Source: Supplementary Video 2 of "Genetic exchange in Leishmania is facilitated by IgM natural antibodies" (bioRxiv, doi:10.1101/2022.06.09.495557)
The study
The authors ask whether something in vertebrate blood, which Leishmania meets when its sand fly host feeds, affects how the parasites behave and exchange genetic material. They add sera or purified serum proteins to parasite cultures and film the cells.

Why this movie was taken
It is part of the basic description of live parasites in culture with serum. It shows unlabelled Leishmania major metacyclic promastigotes in culture medium with 20% fetal bovine serum plus 5% heat-inactivated adult dog serum, filmed 30 min after seeding (labelled 'Event 2'). Single grey-scale panel, apparently phase contrast; no fluorescent markers. Stated scale bar 20 µm. No clock is printed, and the frame interval and real duration are not given. The file is matched by its supplied caption; a similar movie (Supplementary Video 3) was taken at 180 min, so the time after seeding is not fully certain.

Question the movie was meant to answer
How do the parasites move, and how do they interact with one another, in medium containing adult dog serum?

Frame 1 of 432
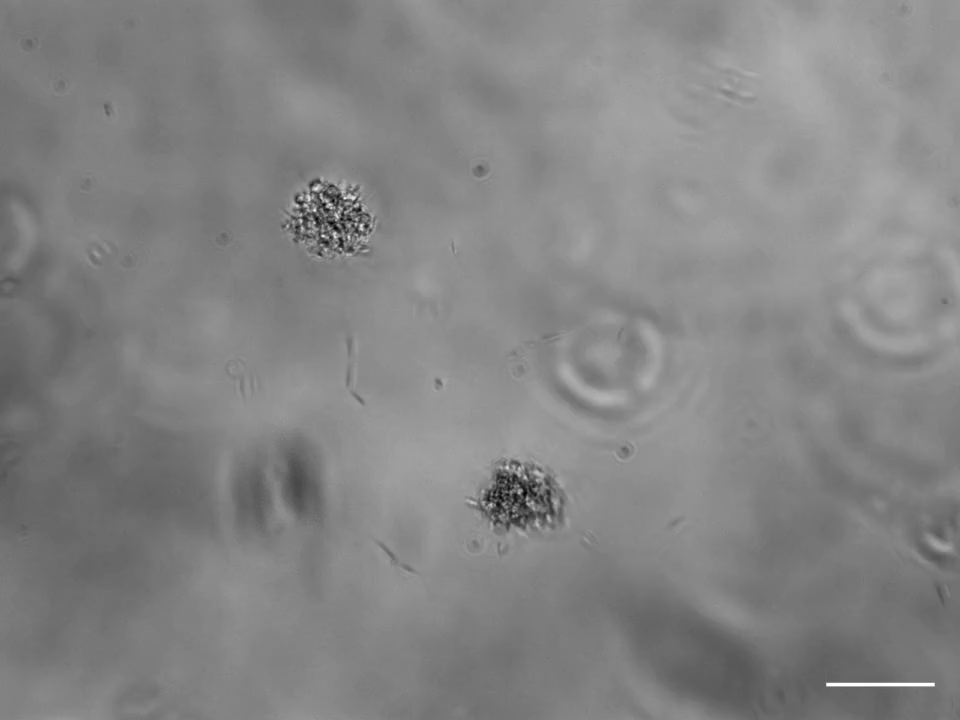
Leishmania major metacyclic promastigotes are the slender, infective stage that develops in the sand fly. A single flagellum leaves the front of each cell and normally pulls it forward by beating from tip to base. The surface coat, rich in lipophosphoglycan and other glycoconjugates, is what serum proteins meet when the fly takes blood. Heating the dog serum inactivates complement, so lysis should be largely removed while antibodies mostly remain. Fetal serum carries little antibody, which makes the adult serum the likely source of any multivalent binder such as IgM. The experiment asks whether these factors change swimming and bring cells into contact, a likely precondition for genetic exchange.

The population is already split between free and aggregated parasites. Two compact, roughly spherical clusters, each about 17 µm across by the stated bar, pack many cells together, with narrow cell ends or flagella fringing their edges. That bar makes single cell bodies only 3–4 µm long, whereas metacyclics of a related species measure 8–10 µm (PMC8238501), so real distances are probably more than twice the stated-bar values used here. Slim single cells and a few apparently end-to-end pairs lie between the clusters, while large blurred rings are probably further clusters outside the focal plane. Serum agglutination probably built these clusters, but self-adhesion or clumping before seeding could look the same. One frame cannot show whether the cells are beating.

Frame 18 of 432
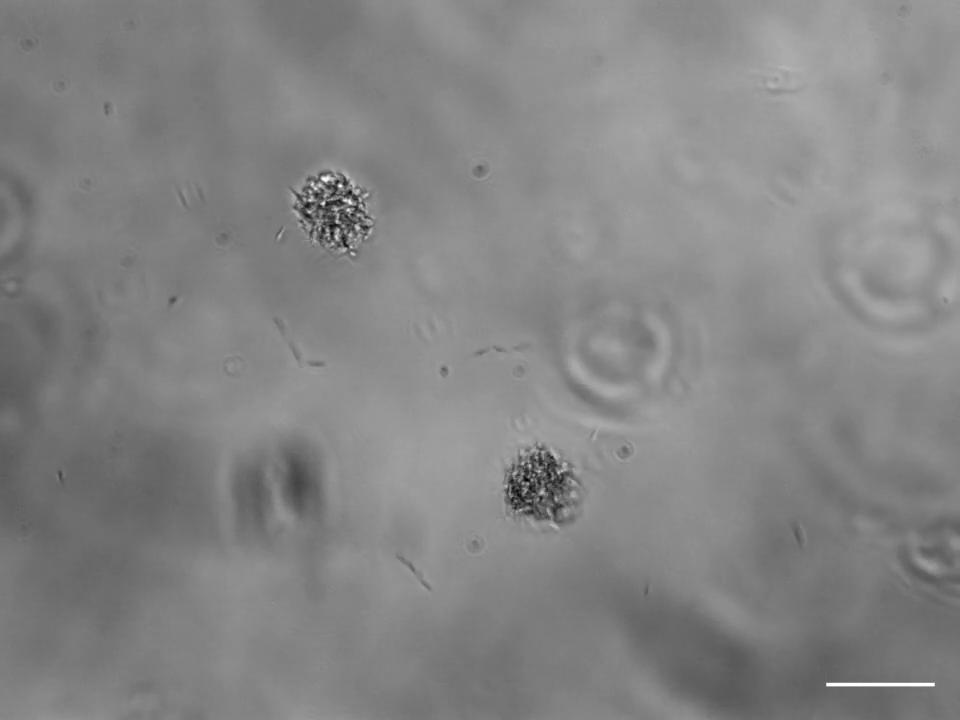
The clusters are living, self-moving bodies: many flagella held in one mass probably pull in different directions, so most thrust cancels and a small imbalance turns or nudges the whole. Both clusters change their pattern of packed cells and outline, consistent with tumbling, and the lower one shifts about 4 µm, mostly in the last few frames. Fixed spots stay put, so stage drift does not explain this.

Free parasites travel farther. One slender cell crosses roughly 19 µm to the edge of the lower cluster, without visibly joining it. The apparent end-to-end pairs move as units and flex at their junctions; the central one bends sharply, then reopens while travelling about 10 µm. That supports physical attachment rather than chance overlap, but adhesion, antibody bridging or late division would all fit, and nothing here shows fusion. The large blurred rings also change, favouring out-of-focus clusters. Cluster size holds roughly steady, so motility persists despite aggregation.

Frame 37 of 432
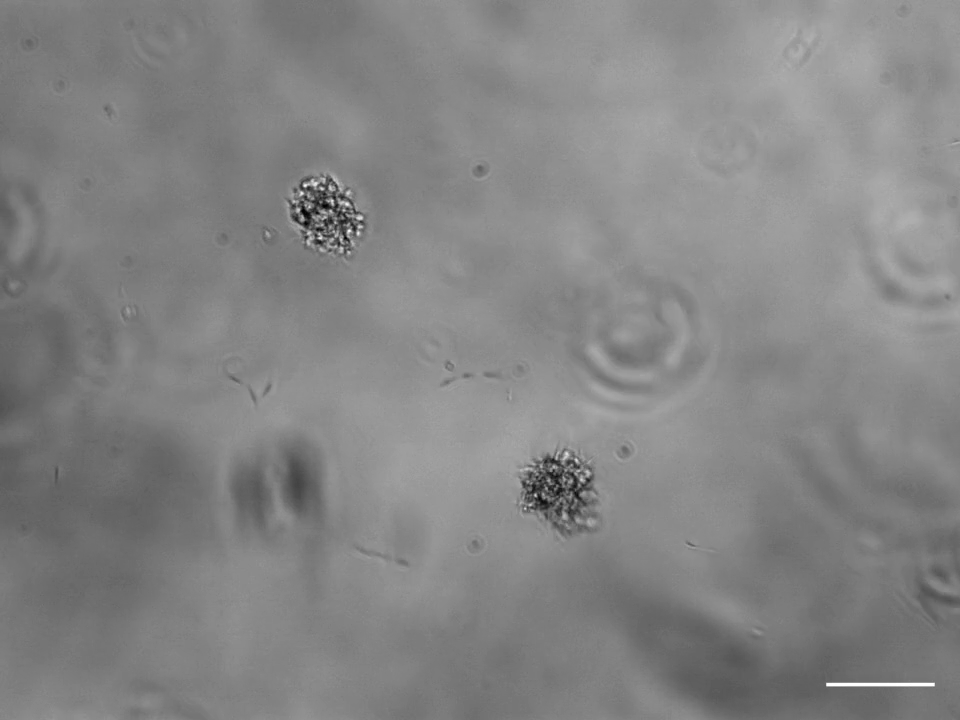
Each joined pair behaves like two motors on a flexible hinge: if both cells keep beating, their unequal, differently aimed thrusts would fold and turn the pair as well as carry it along. The left pair travels about 10 µm while closing from an open bend into a sharp V. The central pair folds and reopens again over roughly 8 µm, and a third swings toward a flatter angle. None separates, so the junctions withstand repeated bending; adhesion, antibody bridging or late division all remain possible.

The lower cluster advances about 4 µm as its outline becomes more lobed and its fringe of cell ends rearranges, suggesting members are held together but not rigidly. The upper cluster moves only about 1 µm, in the opposite direction. These differing motions are better evidence against drift than the fixed spots I cited earlier, which could be dirt on the optics. No clear recruitment into a cluster is seen, although the cell last seen beside the lower cluster cannot be traced.

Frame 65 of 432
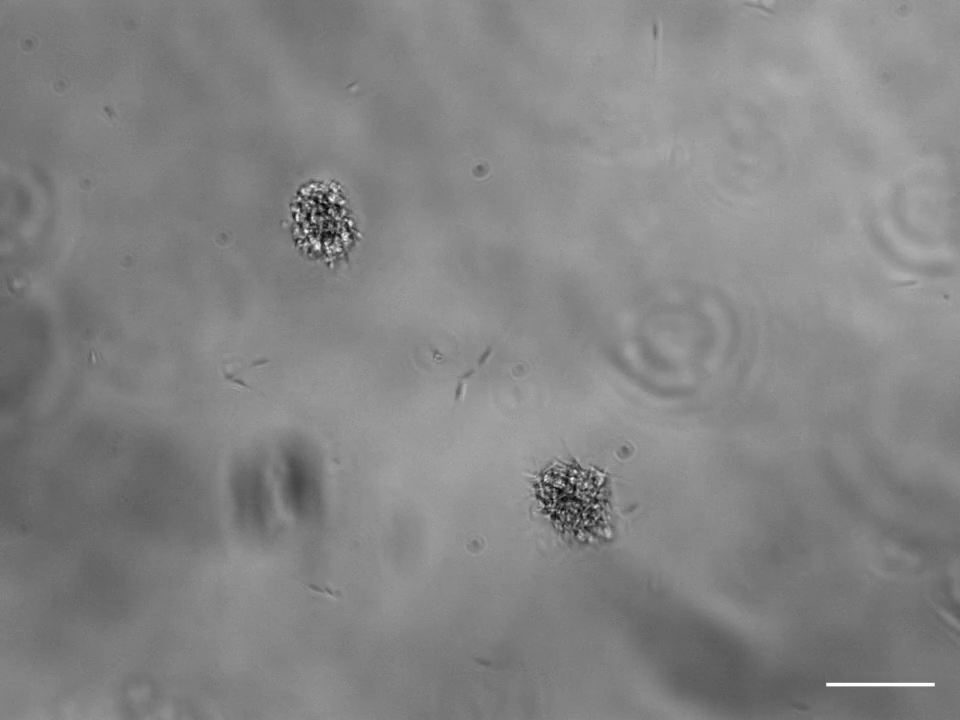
A chain releases a live swimmer, so the bonds in small groups can break. The lowest joined group, three bodies in a row, stretches at its lower joint around frames 57–59. The end cell then pulls free and swims about 16 µm away in five frames, a thread, probably its flagellum, leading it. The two remaining bodies stay together and drift the other way. Opposing thrusts probably tore a weak bond, though late division could end similarly.

The other joined cells hold while flexing. The left group shows three separate bodies, not the two I counted: two line up into a long arm, the third swings out to a right angle, and the group then folds into a V. The central group, also three bodies, swings from nearly level to steeply oblique with little net travel, as expected when opposing thrusts turn rather than propel.

A free cell to the right of the lower cluster, apparently the same one throughout, moves away, turns, then covers about 20 µm to stop a few micrometres short of its edge. It has not attached, and nothing shows whether attraction or chance steered it. The lower cluster moves about 3 µm and a defocused one roughly 7 µm, while the upper barely shifts. Unequal thrust probably contributes, though local flow could too.

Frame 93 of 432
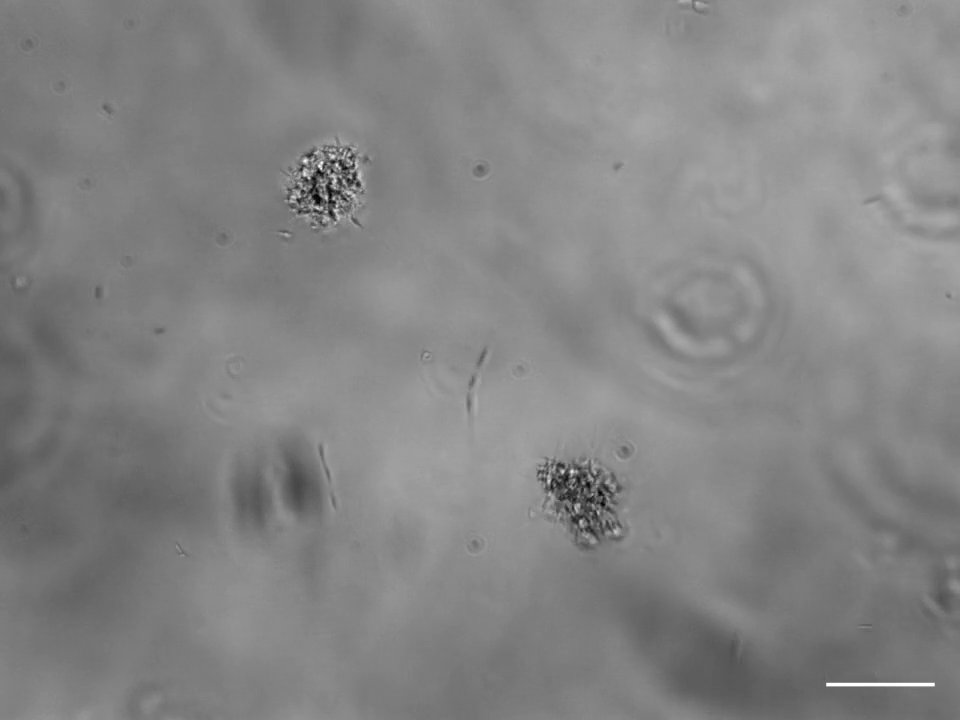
The left joined group now swims while held together. It travels about 24 µm, opening its V, bending again partway, and ending almost straight, end to end. Straightening probably aligns its cells, but net progress still needs unequal thrust if the outer flagella point opposite ways. The three-body central chain kinks, straightens and curves gently, yet shifts only about 1 µm, so its forces nearly balance. A thin thread, probably a flagellum, extends from its lower tip, hinting that this end cell's flagellar end faces outward, away from the junction.

The upper cluster, nearly stationary earlier, moves about 7 µm and becomes rounder. The lower cluster moves only about 1 µm but stretches into a lobed wedge, consistent with many beating cells pulling on flexible bonds, though rotation could also alter its outline. One slender cell appears at the upper cluster's lower edge and stays there briefly as the cluster moves; it could be a newcomer or a member swung into view. The cell that had approached the lower cluster is lost from view, so its attachment remains unproven.

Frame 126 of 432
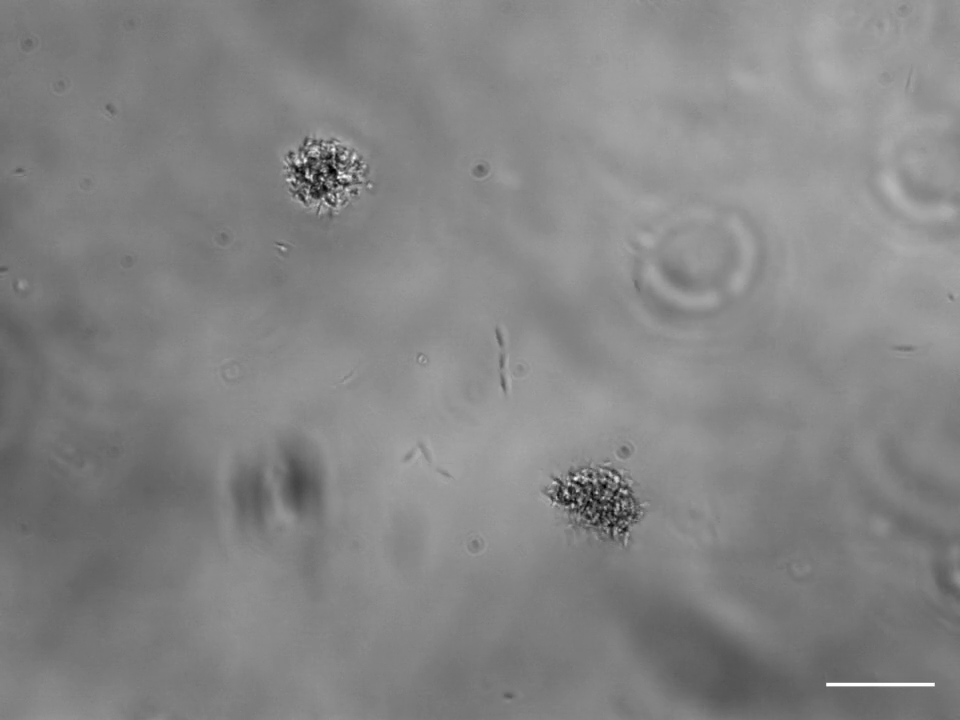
The central chain briefly links to the lower cluster by a thread without being captured. As the chain bends, the thread from its lower cell, probably that cell's flagellum, lengthens, and around frames 108–110 a continuous line runs to the cluster's edge, perhaps meeting a member's flagellum. The line then breaks up and the chain straightens and moves off, about 7 µm in all. Contact by flagella alone may be too weak to hold.

A free cell above the same cluster turns and swims down to its upper edge by frame 107, then is lost there; it may have joined or passed at another depth.

The left group travels about 19 µm toward the lower cluster, mostly early on. It bends into a zigzag, which needs two hinges and so fits three cells, straightens almost end to end, then bends back into a V as its advance stalls and it edges away. Its bonds probably transmit thrust while leaving the junctions free to bend.

The lower cluster contracts from a lobed wedge to a blunter oval, moving about 3 µm. The upper moves about 2 µm, and the slender cell at its edge is no longer distinct. A defocused cluster moves steadily about 10 µm, consistent with unequal thrust or flow at its depth.

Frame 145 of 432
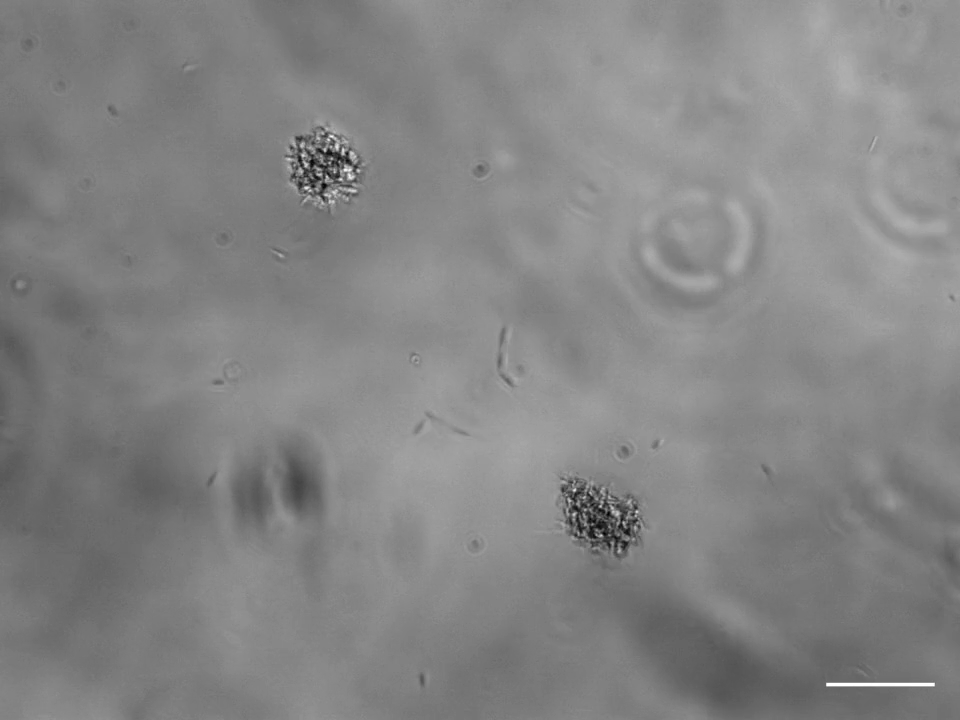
A single free promastigote shows what one unattached motor can do. It leaves the edge of the large defocused cluster, runs almost straight for about 43 µm past the lower cluster, then stalls and reorients. A run ending in a turn fits the usual tip-to-base beat giving way to a reorienting one, though the flagellum's beat is not resolved. Over the same interval the left group travels only about 6 µm, so joining probably wastes much of the thrust.

The left group's longer arm realigns from a kink into a line while its hinge flattens and refolds, in keeping with three cells. The central chain stays nearly straight for most of the interval, then bends sharply at its lower joint, barely shifting.

The lower cluster loses its pointed end and moves about 3 µm. Cell ends or flagella project briefly from its upper edge, then vanish, suggesting mobile, tethered members. Another cell lingers several micrometres from that edge without attaching, so proximity alone does not ensure capture.

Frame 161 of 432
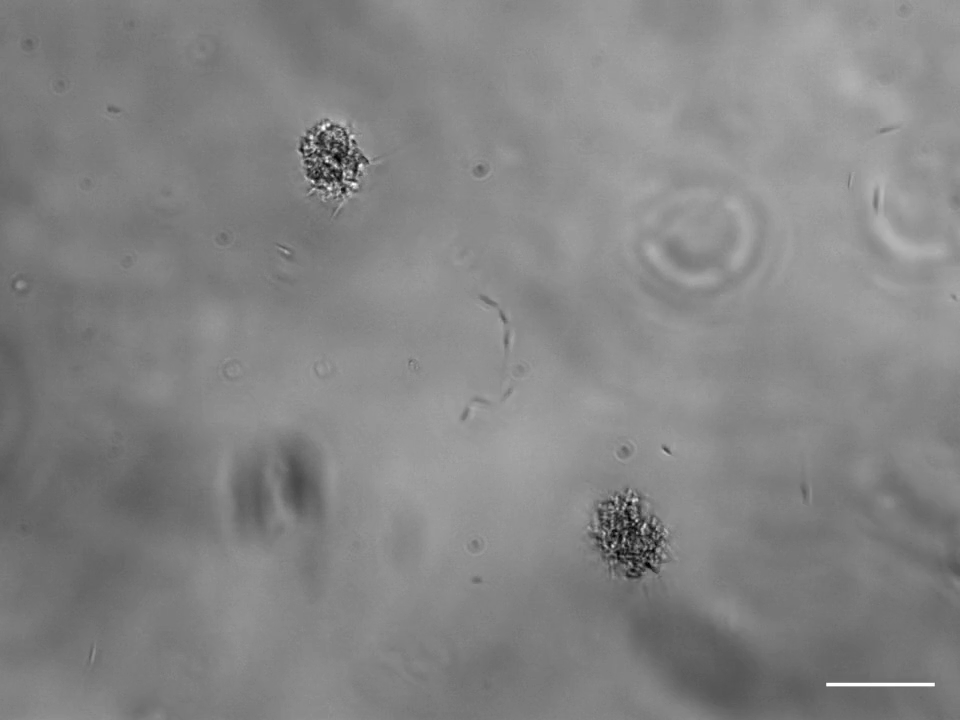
The two joined groups have now met, an encounter by which small chains could grow into larger aggregates. The left group advances about 9 µm while its hinge refolds, and the central chain bends into an arc with a thin thread, probably the end cell's flagellum, reaching down to the left group's near end. Together they trace one nearly continuous S-shaped line. Contact looks likely, but overlap at different depths is possible, and only shared movement afterwards would show that they have joined.

The lower cluster moves about 6 µm and changes from a lobed oblong to a blunter oval; its fringe of fine cell ends or flagella is clearest midway. The upper cluster shifts only about 2 µm, but a thin thread about 8 µm long now projects from its edge, suggesting that at least one member points its flagellum outward and could contribute thrust.

One free cell descends about 14 µm, turns and heads back. The cell beside the lower cluster reorients without attaching.

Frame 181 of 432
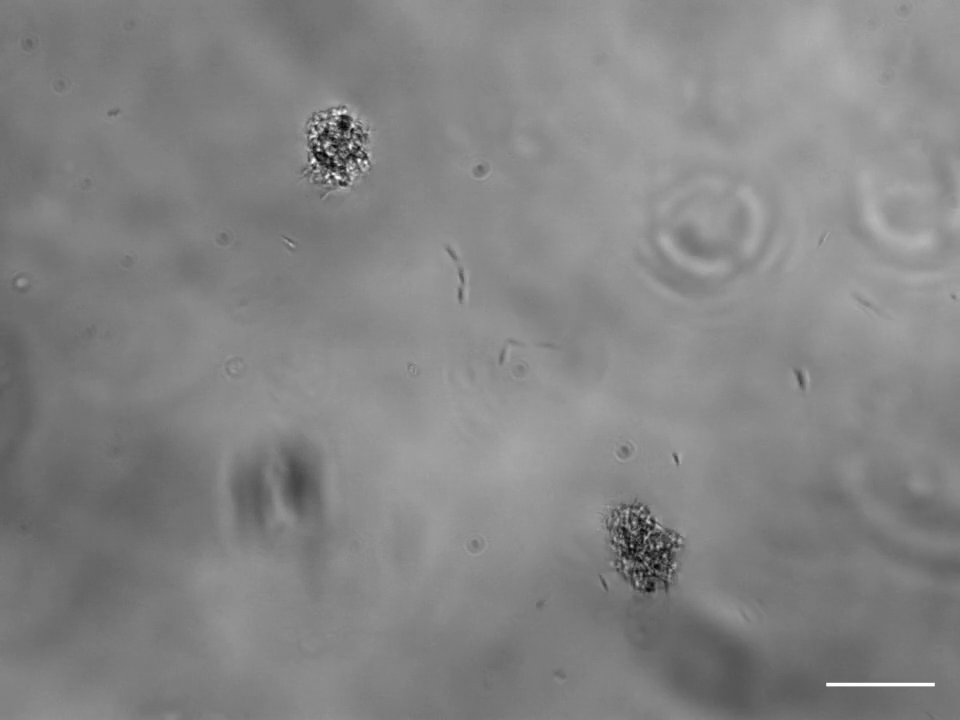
Two free promastigotes meet to the right of the lower cluster, the small-scale encounter from which pairs, and then larger aggregates, could start. One swims steadily about 25 µm upward and turns, while another comes down to it. They form a V, then appear closely side by side and shift together by about 4 µm. Serum bridging, if present, could hold such a chance contact, but this shared movement is too brief to exclude overlap at different depths. Nothing indicates fusion.

The two joined groups do not stay together, so the contact I called likely was transient or only an overlap. Each travels about 11 µm, and they come close again before the central chain leaves, opening a gap of similar length. Both keep their own joints while flexing, so established bonds outlast this meeting.

The clusters move only about 3 µm. The lower becomes notched and lobed, consistent with flexible packing or rotation; its nearby cell reorients and still does not attach. The thread on the upper cluster is no longer visible.

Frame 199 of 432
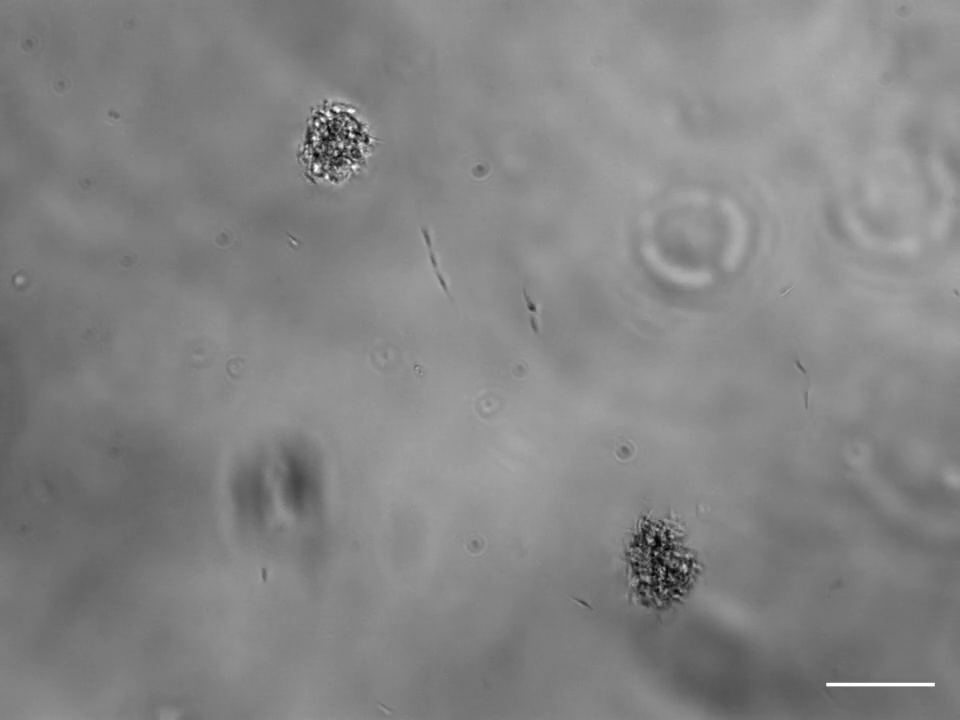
The new contact right of the lower cluster stretches, parts and closes again, so its cells probably stay tethered. The two cells extend, fold into a V and travel about 7 µm together, strengthening the case for real attachment. A gap of about 8 µm then opens abruptly around frames 196–198, with no body visible between them. By frame 199 it has shrunk to about 4 µm and a thin thread, probably a flagellum, spans it. A flagellar tether that outlasts body contact would explain this, although two cells meeting again by chance would look similar.

The established chains hold. The left group, now right of the central chain, opens from a V through a zigzag to almost straight, moving about 7 µm; the zigzag again shows three cells on two hinges. The central chain straightens with fine threads at both tips. If these are flagella, both end cells pull outward, stretching the chain while largely cancelling its progress.

The lower cluster moves about 4 µm and loses its notch. A curved thread, probably a flagellum, briefly reaches from its upper edge toward a nearby cell, which drifts closer and blurs without visibly joining. Another cell visits its lower edge and leaves, so many encounters end without capture.

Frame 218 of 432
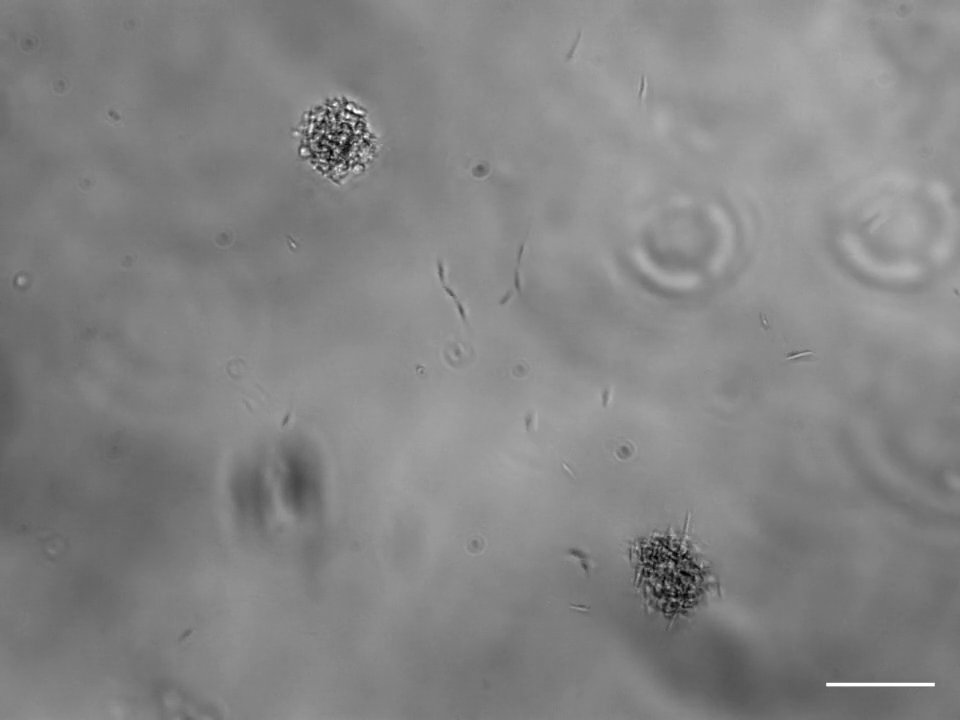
The lower cluster gives the best candidate so far for recruitment, because adhesion that holds a swimmer end-on would enlarge an aggregate one cell at a time. Midway, a slender rod about 5 µm long appears at its upper edge and stays with it as the cluster moves about 3 µm. Its lower end finally looks embedded, but a member rotating outward would look the same. Other encounters fail: one dark cell or small group reaches the left edge, then retreats about 10 µm and bends, while a free cell near the upper-left edge leaves, covering roughly 19 µm.

The two-part form to the right of that cluster straightens, folds compactly, then reopens with its cells nearly side by side. This continuity favours a surviving or renewed bond over separation.

The central chain bends into a zigzag and advances about 6 µm. The other group folds and re-extends while moving about 8 µm the opposite way, its three bodies still connected. Both chains therefore remain flexible and motile, with no sign of fusion. The upper cluster barely shifts.

